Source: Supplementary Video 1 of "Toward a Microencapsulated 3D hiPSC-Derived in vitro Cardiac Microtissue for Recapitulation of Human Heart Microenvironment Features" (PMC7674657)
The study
The authors enclose human iPSC-derived cells (line DF19-9-11T.H) in alginate capsules about 1,500 µm wide. Pre-formed cardiomyocyte aggregates (about 142 µm on average before encapsulation) are mixed with single endothelial and mesenchymal cells and cultured in agitated suspension for 15 days. Capsules with cardiomyocyte aggregates alone are a control.

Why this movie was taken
It belongs to the functional tests at day 15. Live capsules were loaded with the calcium dye Fluo-4 (shown in grey; brighter when calcium is higher) and filmed at 37 °C on a spinning disk confocal. Single panel, no labels. The methods give 30 s recordings, so 300 frames would be about 0.1 s each (inferred). No scale bar. The file has no descriptive caption: it is probably the mixed-cell microtissue, but whether it was untreated or given norepinephrine (60 µM) is not stated.

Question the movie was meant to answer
How does the calcium signal behave over time in the encapsulated cells, and where?

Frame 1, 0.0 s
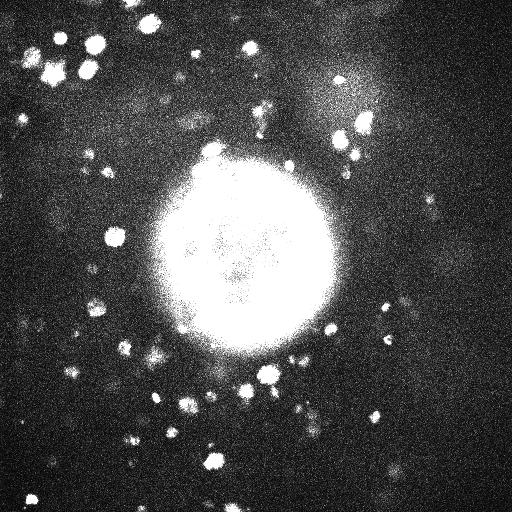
A compact cardiomyocyte aggregate sits in alginate, surrounded by scattered single cells and small clusters; this fits the mixed microtissue, where these would mostly be endothelial and mesenchymal cells, although Fluo-4 cannot identify cell type. The neighbours are mostly rounded and separate, probably because plain alginate offers mammalian cells few adhesion sites.

In cardiomyocytes generally, each action potential opens L-type calcium channels, and the entering calcium triggers further release from the sarcoplasmic reticulum through ryanodine receptors. Calcium activates the myofilaments, then SERCA and the sodium-calcium exchanger clear it, allowing relaxation. Gap junctions can spread excitation so that a whole aggregate fires together. The recording tests whether this aggregate cycles spontaneously and as a unit, and whether the surrounding cells take part. Norepinephrine, if given, would be expected to speed the rhythm through beta-adrenergic receptors.

At this moment Fluo-4 signal is very high across the aggregate, consistent with a calcium transient near its peak, but dense packing and heavy dye loading could look the same. Much of it is saturated, so the peak height is lost. The slightly weaker patches in the interior may reflect poorer dye entry or light loss rather than lower calcium. One frame cannot establish beating; a synchronous fall and return would.

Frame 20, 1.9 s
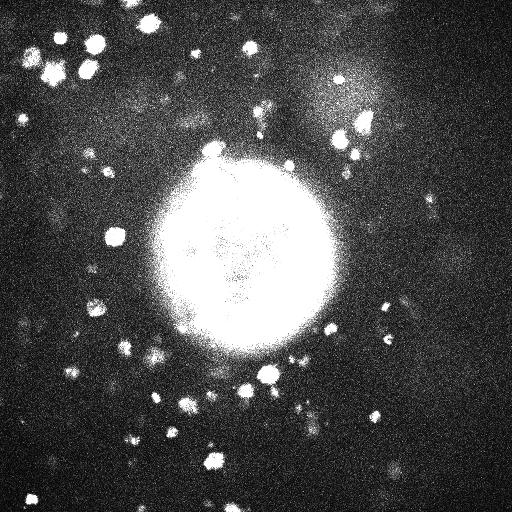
The aggregate completes one calcium cycle and fires again, which shows that its cardiomyocytes are active and electrically coupled. Fluo-4 stays near its peak until about 0.3 s, drops steeply by 0.6 s, settles to a low plateau from about 1.0 to 1.6 s, then jumps across the whole aggregate at about 1.8 s. This slow fall and abrupt return fits clearance by SERCA and the sodium-calcium exchanger, followed by a new action potential triggering sarcoplasmic reticulum release. The rise takes about 0.1 s and shows no travelling front, so gap junctions probably spread excitation within that time. One cycle of roughly 1.9 s suggests about 30 beats per minute, if the inferred frame rate is right.

So the initial brightness was mostly a transient, not just static dye. Between beats, patches of the rim stay bright, probably from better dye loading, though higher resting calcium is possible.

The surrounding cells, including dim unsaturated ones, show no calcium cycle of their own, but they do move with the beat. Cells just below the aggregate sit farther out at each calcium peak, by roughly 1% of the aggregate's width, and settle back between peaks. The cardiomyocytes therefore probably contract and pull on the gel. The apparent swelling of the aggregate itself is largely saturated glow.

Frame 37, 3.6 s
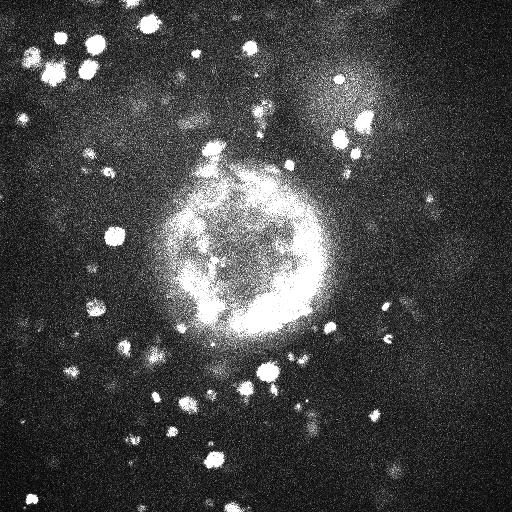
The aggregate relaxes from its second beat almost exactly as it did from the first, which supports a regular pacemaker-like rhythm with calcium cleared each time. Fluo-4 stays near its peak until 2.2 s, falls most steeply by 2.5 s, more slowly to about 3.0 s, then remains low to 3.6 s. SERCA probably does most of the removal, with the sodium-calcium exchanger exporting the rest. Because no beat has begun by 3.6 s, the interval is at least about 1.7 s, consistent with the earlier estimate.

The core dims along with the rim, so deep cells probably cycle too, though out-of-focus signal from neighbours could contribute. The same stretch of rim stays bright between beats, which favours a fixed difference in dye loading, depth or resting calcium over delayed recovery. Patches that emerge from saturation first were not necessarily cleared faster.

Surrounding cells still show no matching transient.

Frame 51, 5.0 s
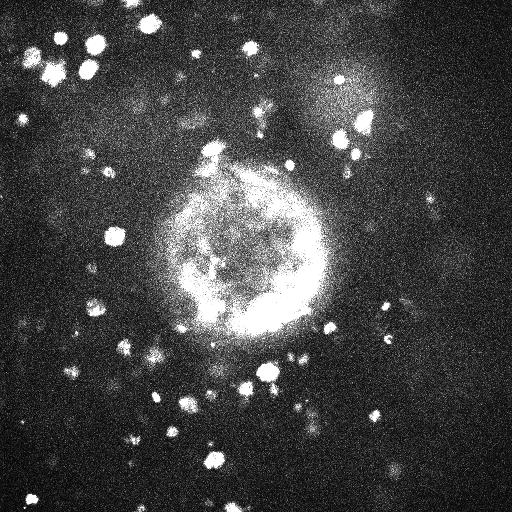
The aggregate fires a third time on schedule, so its pacemaker rhythm is now supported by two similar intervals. Fluo-4 is low at 3.6 s and near saturation across the whole aggregate by 3.8 s, about 1.9 s after the previous rise, or roughly 31 beats per minute if the frame rate is right. Without an untreated comparison, that rate cannot reveal whether norepinephrine was given.

Again no front is visible. In hiPSC-cardiomyocyte monolayers, conduction runs at about 9 to 11 cm per second [PMC7844414], which would cross an aggregate this small in milliseconds, so neither the wave nor its pacemaker site could be seen here.

Calcium falls slowly at first, most steeply from 4.3 to 4.5 s, and is close to its pre-beat level by 5.0 s. This repeatable recovery suggests that SERCA and the exchanger keep pace with release.

Cells beside the aggregate do not flash, but the gel holding them moves. Those just below shift away within about 0.2 s of the calcium rise and return as calcium falls, while several above and to the side are drawn slightly toward the aggregate. This mixed pattern suggests that contraction shifts or reshapes the aggregate rather than simply shrinking it in this plane.

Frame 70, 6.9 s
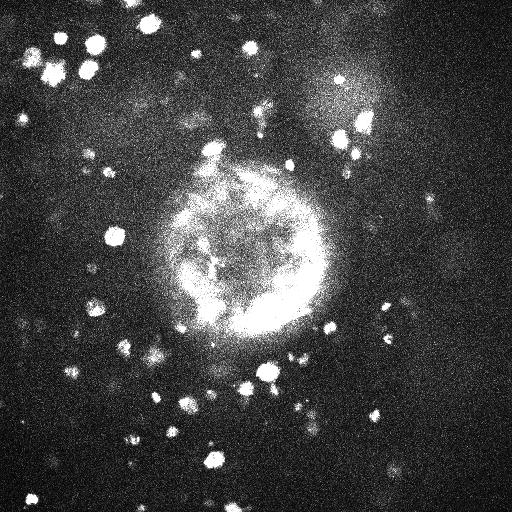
The aggregate fires a fourth time and clears its calcium again, so three successive intervals of about 1.8 to 1.9 s now support a stable pacemaker rhythm with no missed or early beats so far. Fluo-4 is low at 5.0 s, dips slightly further by 5.3 s, and has jumped across the whole aggregate by 5.6 s, so a little calcium is probably still being removed right up to the next action potential.

The core, one of the few unsaturated regions, is slightly brighter at 6.0 s than at 5.6 s. Release may therefore still have been building at 5.6 s, but saturation hides whether the rim did the same, so this is not evidence of an inward wave.

Calcium falls most between 6.0 and 6.3 s, then more slowly, and nears its pre-beat level by 6.9 s, as expected if SERCA and the exchanger remove less as calcium falls. Surrounding cells, even those touching the rim, show no clear matching transient.

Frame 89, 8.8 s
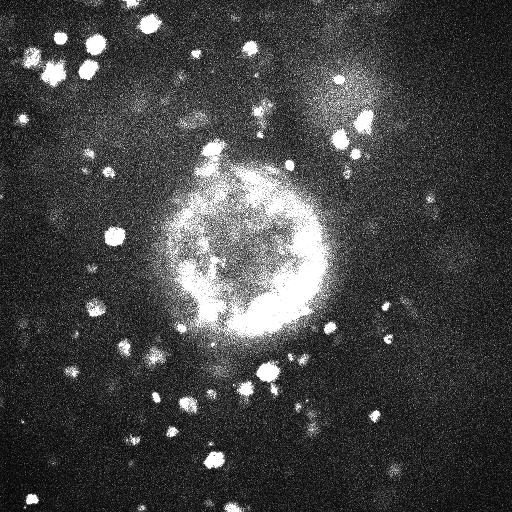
The aggregate fires its fifth beat, and this time the rise is caught partway. Fluo-4 is still low at 7.2 s, moderately higher on opposite sides of the rim and in the core at 7.5 s, and near saturation by 7.8 s. The resting pattern brightens broadly, with no clear leading edge, which strengthens the case for near-synchronous excitation through gap junctions. The intermediate level probably reflects sarcoplasmic reticulum release still building, as suspected in the previous beat. An exposure spanning the upstroke, or a small pacemaker-related calcium rise before the action potential, could look similar.

The onset is again just over 1.9 s after the last, so the rhythm holds near 31 beats per minute. Calcium has fallen about halfway by 8.3 s and then declines ever more slowly, still slightly above its resting level at 8.8 s, as expected if SERCA and the exchanger slow as calcium falls. With no obvious build-up from beat to beat, removal probably still matches each release. Surrounding cells show no matching transient.

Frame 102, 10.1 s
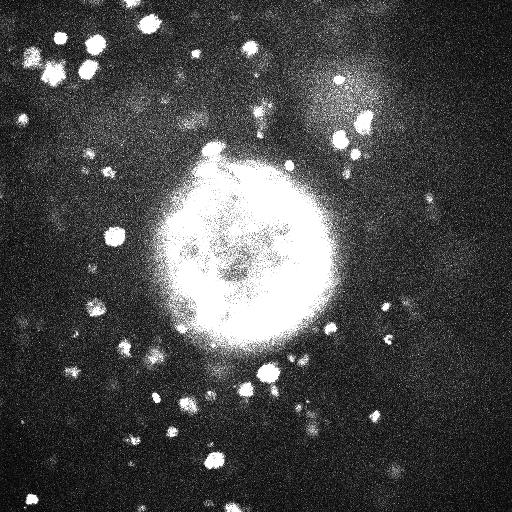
The aggregate fires its sixth beat on time and begins to recover, so its pacemaker rhythm continues without a missed beat. Fluo-4 finishes its slow decline and stays low to 9.4 s, then rises steeply across rim and core at about 9.5 s. This onset falls just under 2 s after the last, within a few hundredths of a second of the previous interval. The average since the second beat remains about 31 beats per minute.

The quiet interval shows no slow calcium climb, which favours an abrupt action potential and sarcoplasmic reticulum release over gradual leak, though a small pacemaker-related rise could be missed. Unlike the fifth upstroke, this one was not caught partway.

Calcium starts to decline by 9.9 s and further by 10.1 s, seen first in the core and a patch of rim. These areas are the least saturated, so they need not clear calcium earlier. Surrounding cells again show no matching transient.

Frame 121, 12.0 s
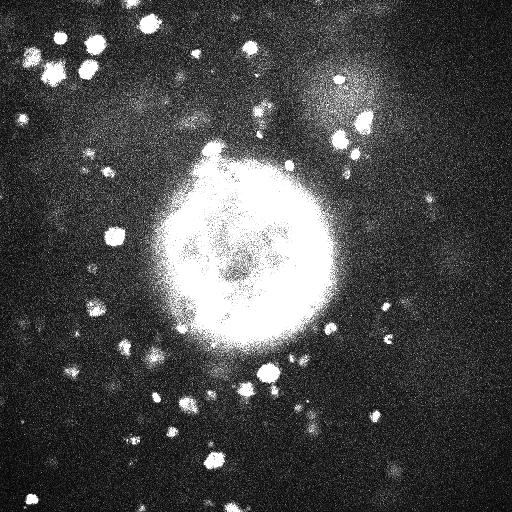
The aggregate finishes clearing its sixth beat and fires a seventh on schedule, so its pacemaker rhythm is very even. Fluo-4 falls most steeply by 10.4 s, is low from 10.7 to 11.3 s, and rises across the aggregate at about 11.4 s, 1.9 s after the previous onset. From the second to the seventh beat the average interval is 1.93 s, or about 31 beats per minute.

The core is still partway up at 11.4 s, peaks at about 11.5 s and dims steadily from then to 12.0 s. Calcium release therefore outpaces removal for only about 0.1 to 0.2 s after the onset, after which removal gains the upper hand. Slow dye response or out-of-focus rim light could contribute, and the saturated rim cannot be compared, so the core's late rise does not show inward conduction.

The surrounding cells show no matching transient.

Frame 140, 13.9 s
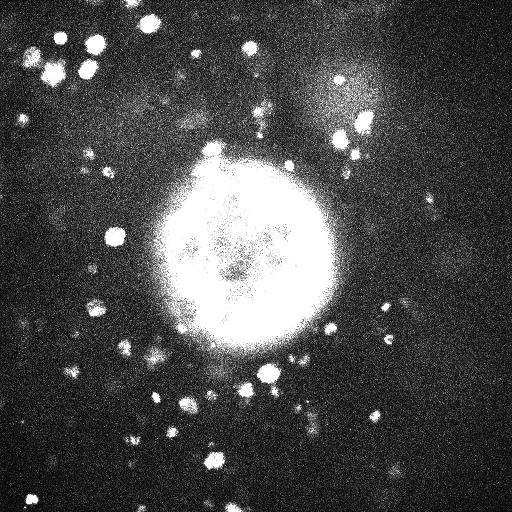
The aggregate clears its seventh beat and fires an eighth, so its pacemaker rhythm continues without a missed beat. Fluo-4 drops most steeply between 12.0 and 12.3 s, changes little from 12.6 to 13.3 s, then rises across rim and core at about 13.4 s and is near its peak by 13.6 s.

This onset comes about 2.0 s after the last, a few hundredths of a second longer than the earlier intervals, which is ordinary pacemaker variability. The average since the second beat remains about 31 beats per minute.

The core dims within 0.3 s of its peak, which suggests that removal by SERCA and the sodium-calcium exchanger has begun to outpace release, while the saturated rim hides its own turning point. The resting pattern again returned between beats, and surrounding cells show no matching transient.

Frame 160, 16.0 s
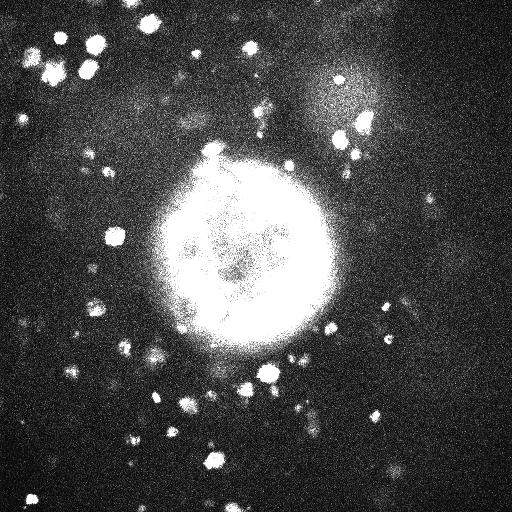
The aggregate clears its eighth beat and fires a ninth, with no missed beat and no change of pace. Fluo-4 falls most steeply between 13.9 and 14.2 s, declines more gently to 14.9 s and shows no build-up at 15.3 s. It is caught partway up across rim and core at about 15.4 s and is near saturation a tenth of a second later. The core then dims by 16.0 s, as removal again outpaces release.

The interval is just under 2.0 s. Intervals average 1.93 s over the first five recorded onsets and 1.96 s since, so any slowing of the pacemaker is no larger than its beat-to-beat variability. All regions are lifted together in the partly risen state, with no leading edge, which again fits near-synchronous excitation.

Surrounding cells show no matching transient.

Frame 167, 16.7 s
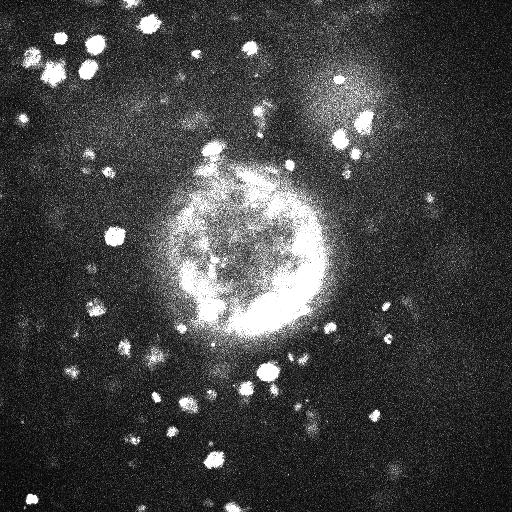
The aggregate clears its ninth beat in one smooth, uninterrupted decline, now followed closely enough to separate a fast phase from a slow one. Fluo-4 in the core and along the less heavily loaded flank falls most between 16.0 and 16.3 s, then more gently to 16.7 s. In cardiomyocytes generally, SERCA dominates the early removal while calcium is high, and both SERCA and the sodium-calcium exchanger slow as it falls. Dye saturation and the display ceiling distort the curve, so it cannot give a true clearance rate.

The cells just below the aggregate are almost back at their resting positions by about 16.2 s, while Fluo-4 in the core is still falling. The muscle therefore probably relaxes once calcium drops below the level that keeps the myofilaments active, before clearance is complete.

Fluo-4 shows no second rise during recovery, so there is no sign of an early afterbeat. Small bright spots inside the aggregate emerge as the surrounding signal drops and then persist, which favours trapped dye or heavily loaded cells over brief calcium sparks. Surrounding cells keep steady calcium signals.

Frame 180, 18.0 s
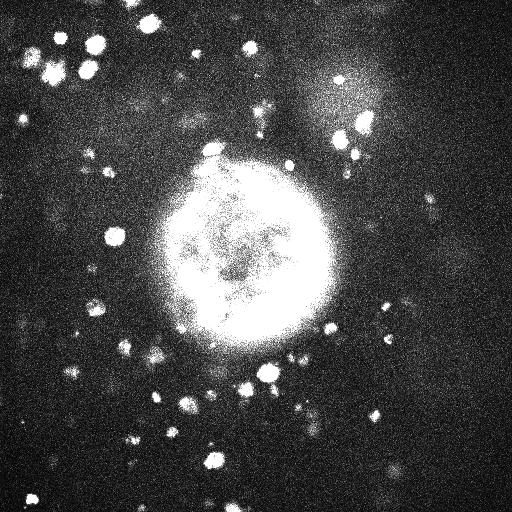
The aggregate fires a tenth beat on time, so its pacemaker remains steady. Fluo-4 stays low with no clear climb from 16.9 to 17.3 s, then rises across rim and core within about 0.1 s and nears saturation by 17.4 s, just under 2.0 s after the previous onset. The average since the second beat is 1.95 s, or about 31 beats per minute, with only ordinary beat-to-beat variability.

The core is brightest at 17.5 s, slightly dimmer at 17.8 s and clearly dimmer by 18.0 s. Removal by SERCA and the exchanger therefore probably overtakes release within about 0.2 s of onset, at least where saturation does not hide the turning point, and gains strongly after about 0.6 s.

The small interior spots hold their places through 17.3 s, far longer than calcium sparks, which typically last tens of milliseconds. Surrounding cells show no matching transient.

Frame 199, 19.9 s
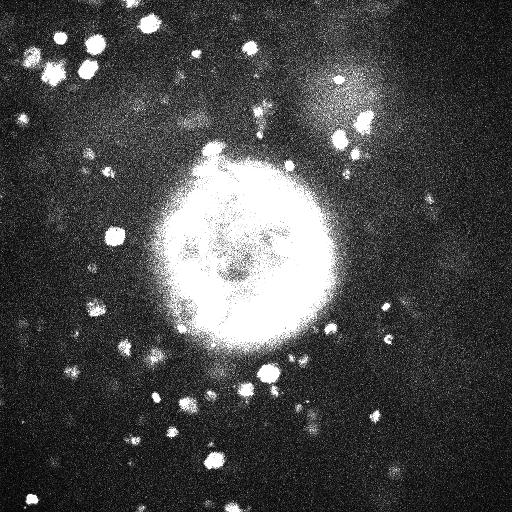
The aggregate clears its tenth beat and fires an eleventh, again caught partway up. Fluo-4 has fallen steeply by 18.3 s, changes little from 18.6 to 18.9 s, is intermediate at 19.3 s and near saturation by 19.6 s, then dims in the core by 19.9 s as removal overtakes release.

The intermediate pattern at 19.3 s closely resembles the falling one at 18.0 s, with the same patches brighter and the core only slightly dimmer. This favours fixed dye loading and depth, rather than an inward wave, as the reason the rim looks brighter. The partial rise could reflect release still building: hiPSC-cardiomyocytes generally lack the organised T-tubules that synchronise release throughout each adult cell [PMC10060306]. An exposure spanning the upstroke could look similar.

This onset follows the last by about 1.9 s, and the average since the second beat remains about 31 beats per minute, so there is no progressive slowing. Surrounding cells show no matching transient.

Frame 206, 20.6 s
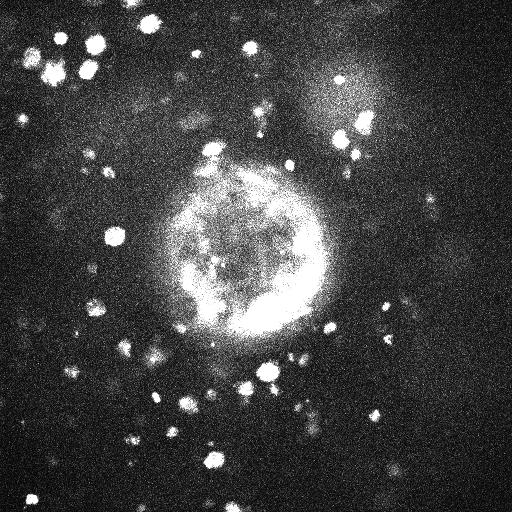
The aggregate clears its eleventh beat in a single decline, and a dim rounded patch embedded in the rim now suggests that rim and core recover together. This patch is largely unsaturated, so its fall can be followed: Fluo-4 drops there and in the core mainly from 19.9 to 20.1 s, then more gently to about 20.4 s, with little change by 20.6 s. Light from brighter neighbours could contribute to both, but the match supports the view that the core only appears to recover first because the rest of the rim is saturated.

The rapid loss followed by a slow tail again fits strong SERCA uptake while calcium is high, with SERCA and the sodium-calcium exchanger slowing as it falls. Fluo-4 shows no second rise, so there is no sign of an early afterbeat. The same small interior spots re-emerge where they did in earlier recoveries, as fixed dye or heavily loaded cells would. Surrounding cells keep steady calcium signals, even those against the rim.

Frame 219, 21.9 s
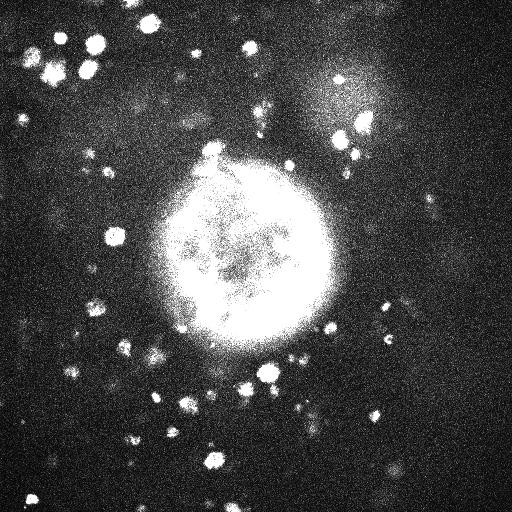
The aggregate completes a quiet interval and fires a twelfth beat, so its pacemaker rhythm remains stable, with no missed beat or sustained slowing. Fluo-4 stays low, with no clear climb, from 20.6 to 21.0 s, then nears saturation across rim and core by 21.3 s. The interval is probably close to 2 s (about 1.7 to 2.4 s allowing for sampling), and the average since the second beat is still about 31 beats per minute.

The core is slightly brighter at 21.5 than at 21.3 s, dims a little by 21.7 s and clearly by 21.9 s, suggesting that release briefly outpaces removal before SERCA and the sodium-calcium exchanger overtake it. The dim patch in the rim also brightens with the beat and fades with the core, which supports a shared time course there, although glow from brighter neighbours could contribute. Saturation still hides the rest of the rim's turning point.

Surrounding cells show no matching transient.

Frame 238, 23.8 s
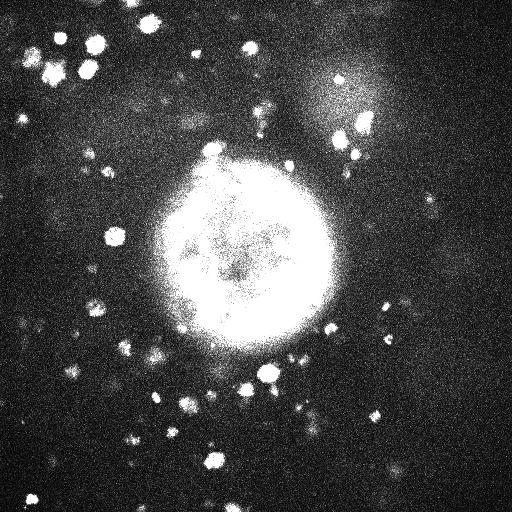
The aggregate clears its twelfth beat and fires a thirteenth on schedule, again caught partway up. Fluo-4 falls most steeply by 22.2 s and changes little from 22.5 to 22.9 s, then is intermediate across rim and core at 23.2 s and near saturation a tenth of a second later. This onset comes about 1.9 s after the last, so the pacemaker rhythm still averages about 31 beats per minute.

In beat after beat the climb from rest to near peak takes no more than about 0.1 s, and the exposure itself may account for much of that. This fits rapid, coordinated sarcoplasmic reticulum release better than a slow pacemaker-related calcium climb. Rim and core rise together with no leading edge.

The core and the dim rim patch both fade by 23.8 s, again suggesting that removal overtakes release there on a shared time course. Surrounding cells show no matching transient.

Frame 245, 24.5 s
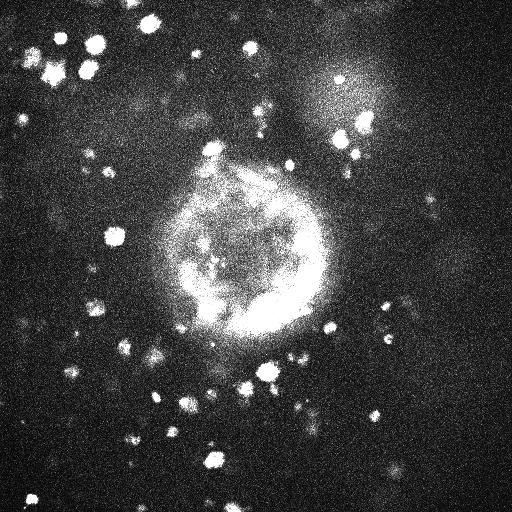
The aggregate clears its thirteenth beat in another single, unbroken decline, and with the upstroke having been caught partway at 23.2 s, one transient can now be timed from start to finish. In the core, the dim rim patch and the less heavily loaded flank, Fluo-4 falls most from 23.8 to about 24.1 s, then more gently to 24.5 s. In the core, the signal is back to half height about 0.8 to 0.9 s after onset and close to rest by about 1.3 s, leaving roughly 0.7 s of quiet in a cycle just under 2 s. Saturation probably makes the transient look longer than it is. Beta-adrenergic stimulation generally speeds SERCA uptake by relieving phospholamban inhibition, but without an untreated recording this duration cannot show whether norepinephrine was given.

The heavily loaded rim continues to emerge from saturation after the core has nearly settled, as a brighter region on a shared time course would, so this need not mean slower clearance. Fluo-4 shows no second rise, and the surrounding cells' calcium signals stay steady.

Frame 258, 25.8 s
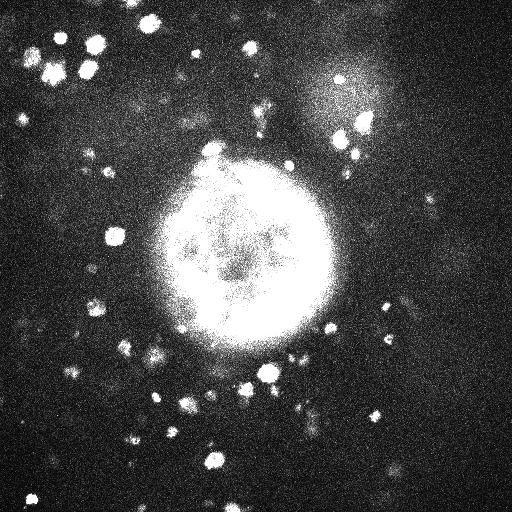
The aggregate ends its quiet phase and fires a fourteenth beat, so its cardiomyocytes have still not missed one. Fluo-4 shows no climb in the core from 24.5 to 25.1 s and nears saturation across rim and core by 25.3 s. This again fits abrupt sarcoplasmic reticulum release after an action potential better than a slow leak. The interval is about 2.0 s, within the narrow scatter so far, and the average since the second beat remains about 31 beats per minute.

The core is brightest at 25.3 s, then dims steadily by 25.6 and 25.8 s, and the dim rim patch fades with it. Removal by SERCA and the sodium-calcium exchanger thus overtakes release soon after onset in both, although light from brighter neighbours could contribute.

Surrounding cells show no matching transient, but those just below the aggregate again shift away with the beat, by close to 1% of its width. Each contraction thus probably still deforms the gel, with little change in its reach since the first beats.

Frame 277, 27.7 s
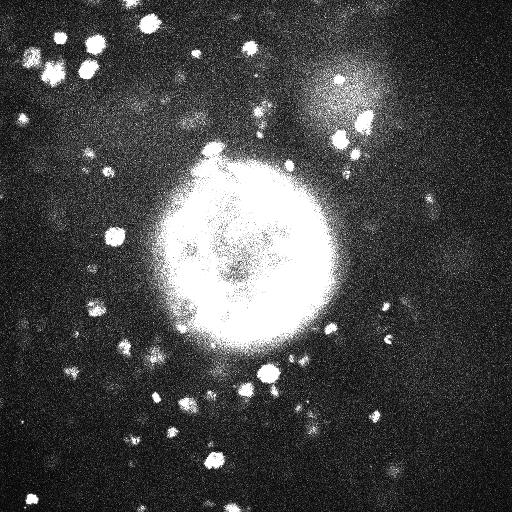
The aggregate clears its fourteenth beat and fires a fifteenth, so its cardiomyocytes have held a rhythm near 31 beats per minute through almost the whole recording. Fluo-4 drops most steeply by 26.1 s, eases to 26.7 s and shows no clear climb at 27.0 s, then nears saturation across rim and core by 27.2 s. The interval is about 2.0 s, close to the running average.

Between beats, the aggregate returns to the same pattern of bright rim and dimmer core, with resting Fluo-4 only a few percent lower than at the start. The surrounding gel has faded similarly, so bleaching is a likely cause, and SERCA and the sodium-calcium exchanger probably still balance release and entry.

Two places depart from this. One rounded interior spot, probably a cell, now rests slightly brighter than in earlier beats. A diffuse, out-of-focus body beside the aggregate is also brightening steadily without following the beat. Slow calcium rise or dye gain could explain either, and focus drift is another possibility.

By 27.7 s the core and the dim rim patch have both dimmed slightly, so removal is again overtaking release there. In-focus surrounding cells show no matching transient.

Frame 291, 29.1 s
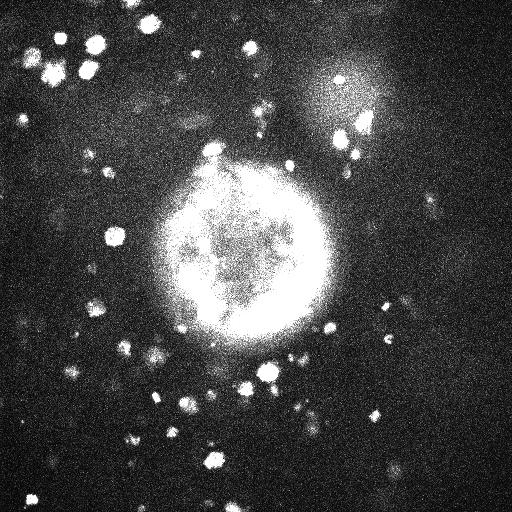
The aggregate clears its fifteenth beat and starts a sixteenth, again caught partway up, so its cardiomyocytes keep their rhythm into the last second of the recording. Fluo-4 drops most by 27.9 s, eases to about 28.4 s and shows no climb through 28.9 s. By 29.1 s it has risen to an intermediate level across the core and both flanks, with no leading edge. The interval is about 1.9 s, and the average since the second beat remains about 31 beats per minute.

The quiet baseline up to the last tenth of a second before the rise favours coordinated sarcoplasmic reticulum release after an action potential over a slow pacemaker-related climb. An exposure spanning the upstroke remains possible.

The interior spots persist through the quiet phase, as fixed dye or heavily loaded cells would, and the one that had brightened stays brighter, so its change outlasts single beats. In-focus surrounding cells show no matching transient, so coupling beyond the aggregate remains unseen, while the diffuse out-of-focus body continues to brighten.

